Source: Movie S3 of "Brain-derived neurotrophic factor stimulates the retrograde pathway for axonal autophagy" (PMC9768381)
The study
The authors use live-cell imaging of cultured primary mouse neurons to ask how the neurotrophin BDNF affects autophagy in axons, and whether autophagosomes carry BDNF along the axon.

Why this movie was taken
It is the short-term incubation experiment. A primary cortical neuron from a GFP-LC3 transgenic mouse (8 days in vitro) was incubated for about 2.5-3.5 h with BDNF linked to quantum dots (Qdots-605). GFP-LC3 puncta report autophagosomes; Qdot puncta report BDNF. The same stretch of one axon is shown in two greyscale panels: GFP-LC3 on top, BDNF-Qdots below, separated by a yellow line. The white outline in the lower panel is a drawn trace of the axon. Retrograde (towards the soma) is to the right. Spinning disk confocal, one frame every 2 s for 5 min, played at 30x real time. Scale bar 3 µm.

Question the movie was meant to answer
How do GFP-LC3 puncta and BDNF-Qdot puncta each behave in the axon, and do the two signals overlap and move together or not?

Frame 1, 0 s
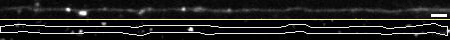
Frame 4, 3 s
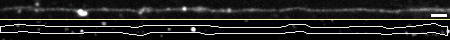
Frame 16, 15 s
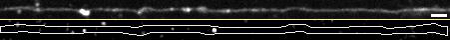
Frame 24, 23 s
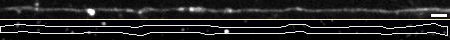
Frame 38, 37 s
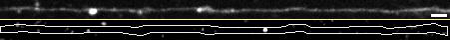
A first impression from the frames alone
One BDNF carrier visits three autophagosomes in turn, holding on the distal side, then the somal side, then leaving somaward. Seen: the Qdot sits roughly 0.7-0.8 µm distal to the larger body (25-51 s), crosses, then holds about 0.7-0.9 µm on its somal side (76-111 s). At the stalled smaller autophagosome it again sits distal (135-154 s), then about 0.5 µm somal (163-171 s). At the mid-axon autophagosome it is about 0.6 µm distal (200 s), then about 0.5 µm somal (214-223 s). It then runs on. Any cargo that passes must cross sides; the repeated holding on both sides is the unusual part. The notes treated these encounters separately. Inference: repeated short-lived surface docking, perhaps sampling for fusion that does not complete. The alternative is slow squeezing past large obstacles in a thin axon. Three encounters by one carrier are only suggestive.

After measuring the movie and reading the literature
BDNF carrier pauses either side of three autophagosomes
In one mouse axon a single particle carrying the growth factor BDNF stopped both before and after each of three autophagosomes it passed, but stops away from bright autophagosomes lasted about as long, so brief attachment cannot be told apart from ordinary slowing while passing large bodies.

What cannot be tested comes first. This is one carrier in one axon, with no marker for tethers, boutons, mitochondria or lysosomes, and no passing simulation was run, so the cause of the pauses is open.

What is seen is solid. One Qdot, followed without a break, stops on both sides of 3 of 3 bright LC3 bodies. It overlaps the larger body at first, trails it by about 0.7 µm for 52 s, crosses at 70-74 s and stays about 0.8 µm ahead for 40 s. At the smaller body it waits at -0.4 µm, backs off, crosses in one step and waits at +0.3. At the mid-axon body the distances are -0.6 and +0.5. A registration error of up to about 0.4 µm could turn the smaller somal holds into near-overlap, but cannot create the side change.

The tests split. Against special docking: three Qdots' stops near LC3 are no longer than stops elsewhere (p=0.83, or 0.17 for bright LC3 only), and this Qdot also stops about 54 s where LC3 signal is at background. In Movie S1, one carrier waits 60 s beside a large TrkB body, so autophagosomes are not required. Against simple obstruction: 5 of 7 carriers pass that body without stopping, and none holds still on the somal side. Against fixed pause sites: independent site sharing was 1 of 10, at chance; my earlier view that sites were shared counted the encountered bodies themselves and is withdrawn.

For contact: the Qdot spends 59% of its time within 1 µm of the three bodies, above spatial and time-shift nulls, and it jitters with the larger body (r=0.67, then 0.56) but not with control bodies. Two LC3 bodies 1.7 µm apart also co-jitter (r=0.48, nine steps), so shared local motion may explain it.

The paper plots this trace in Fig. 5A without comment on side switching and describes one apparently tethered pair in Movie S4. The nearest work I opened is a review stating that stationary cargo impedes passing cargo; the primary report it cites could not be opened. What remains new is the BDNF-autophagosome pairing and the two-sided hold in one carrier.

I put ordinary pausing and slow passing at about 55%, brief tethering at about 25%, and fusion sampling below 5%. The docking interpretation can be neither supported nor excluded from this movie.

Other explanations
(a) Brief physical docking or tethering to the LC3 body, about 25%. FOR: step-to-step displacement correlates with the larger body, r=0.67 at 18-70 s (0 of 26 circular shifts as high) and r=0.56 at 76-116 s (p about 0.05); control pairs range from -0.42 to +0.04 and the larger body's steps do not correlate with a Qdot fixed outside the axon. 3 of 3 encounters are two-sided; proximity exceeds both nulls. The paper describes one apparently tethered pair in S4. AGAINST: two LC3 bodies about 1.7 µm apart also co-jitter, r=0.48 over 9 steps, so shared local motion is possible. Smaller body r=0.29, p=0.12. Mid-axon r=0.68, p=0.012, by permutation only, and it spans the crossing. Hold lengths do not exceed those elsewhere.
(b) Sampling for fusion: under 5%; no fusion or content-transfer marker.
(c) Fixed pause sites such as boutons: about 10%; independent site sharing was 1 of 10, at chance. Stops also do not track axon LC3 brightness, a crude stand-in for local thickness.
(d) Tracking swap: about 2%. (e) Misregistration as the cause of the side change: about 3%; a constant shift cannot reverse sign, though it can shrink the smaller somal holds.

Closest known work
Nearest opened: PMC6823667 (review, passages read): stationary cargo impedes moving cargo of any type and causes local build-up, citing Che 2016 and Sood 2018. Same general phenomenon; new here is only the BDNF carrier with LC3 bodies and the two-sided hold, 3 of 3 encounters of 1 carrier.
PMC4695265 (Che, Chowdary and Cui 2016, 'Cargos slow down when crossing stationary organelles'): not openable; known from title and citation only, so it may already cover two-sided slowing.
PMC9008462 (passages read): BDNF-Qdots in sensory axons alternate runs and pauses; no LC3 in the passages read.
PMC6884526 (passages read): TrkB amphisomes stop preferentially at boutons; there TrkB is in the LC3 organelle, here the Qdot is separate.
PMC10645962 (passages read): cargo stops at obstacles and turns back in COS-7 cells.
PMC5385568 (abstract only in search): TrkB-containing autophagosomes.

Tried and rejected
Fixed shared pause sites: withdrawn, 1 of 10 against a null of 3.0; the first 8 of 10 was circular. Stops at thicker axon, using LC3 haze as a stand-in: no relation. Longer holds at LC3: not found, p=0.83 and 0.17. Track swap and misregistration as the cause of the side change: rejected. Steady LC3 on the running Qdot: not found; rises at 132, 180 and 188-192 s fit crossing faint puncta. Larger body calmer or livelier after the Qdot leaves: no change (step SD 1.78 vs 1.86 px). Not run: passing simulation, comparison with mitochondria or LAMP1 bodies (unlabelled). The bright and dim Qdots gave no independent count: the bright one crosses none of the three bodies, and the dim one rides with the mid-axon body.

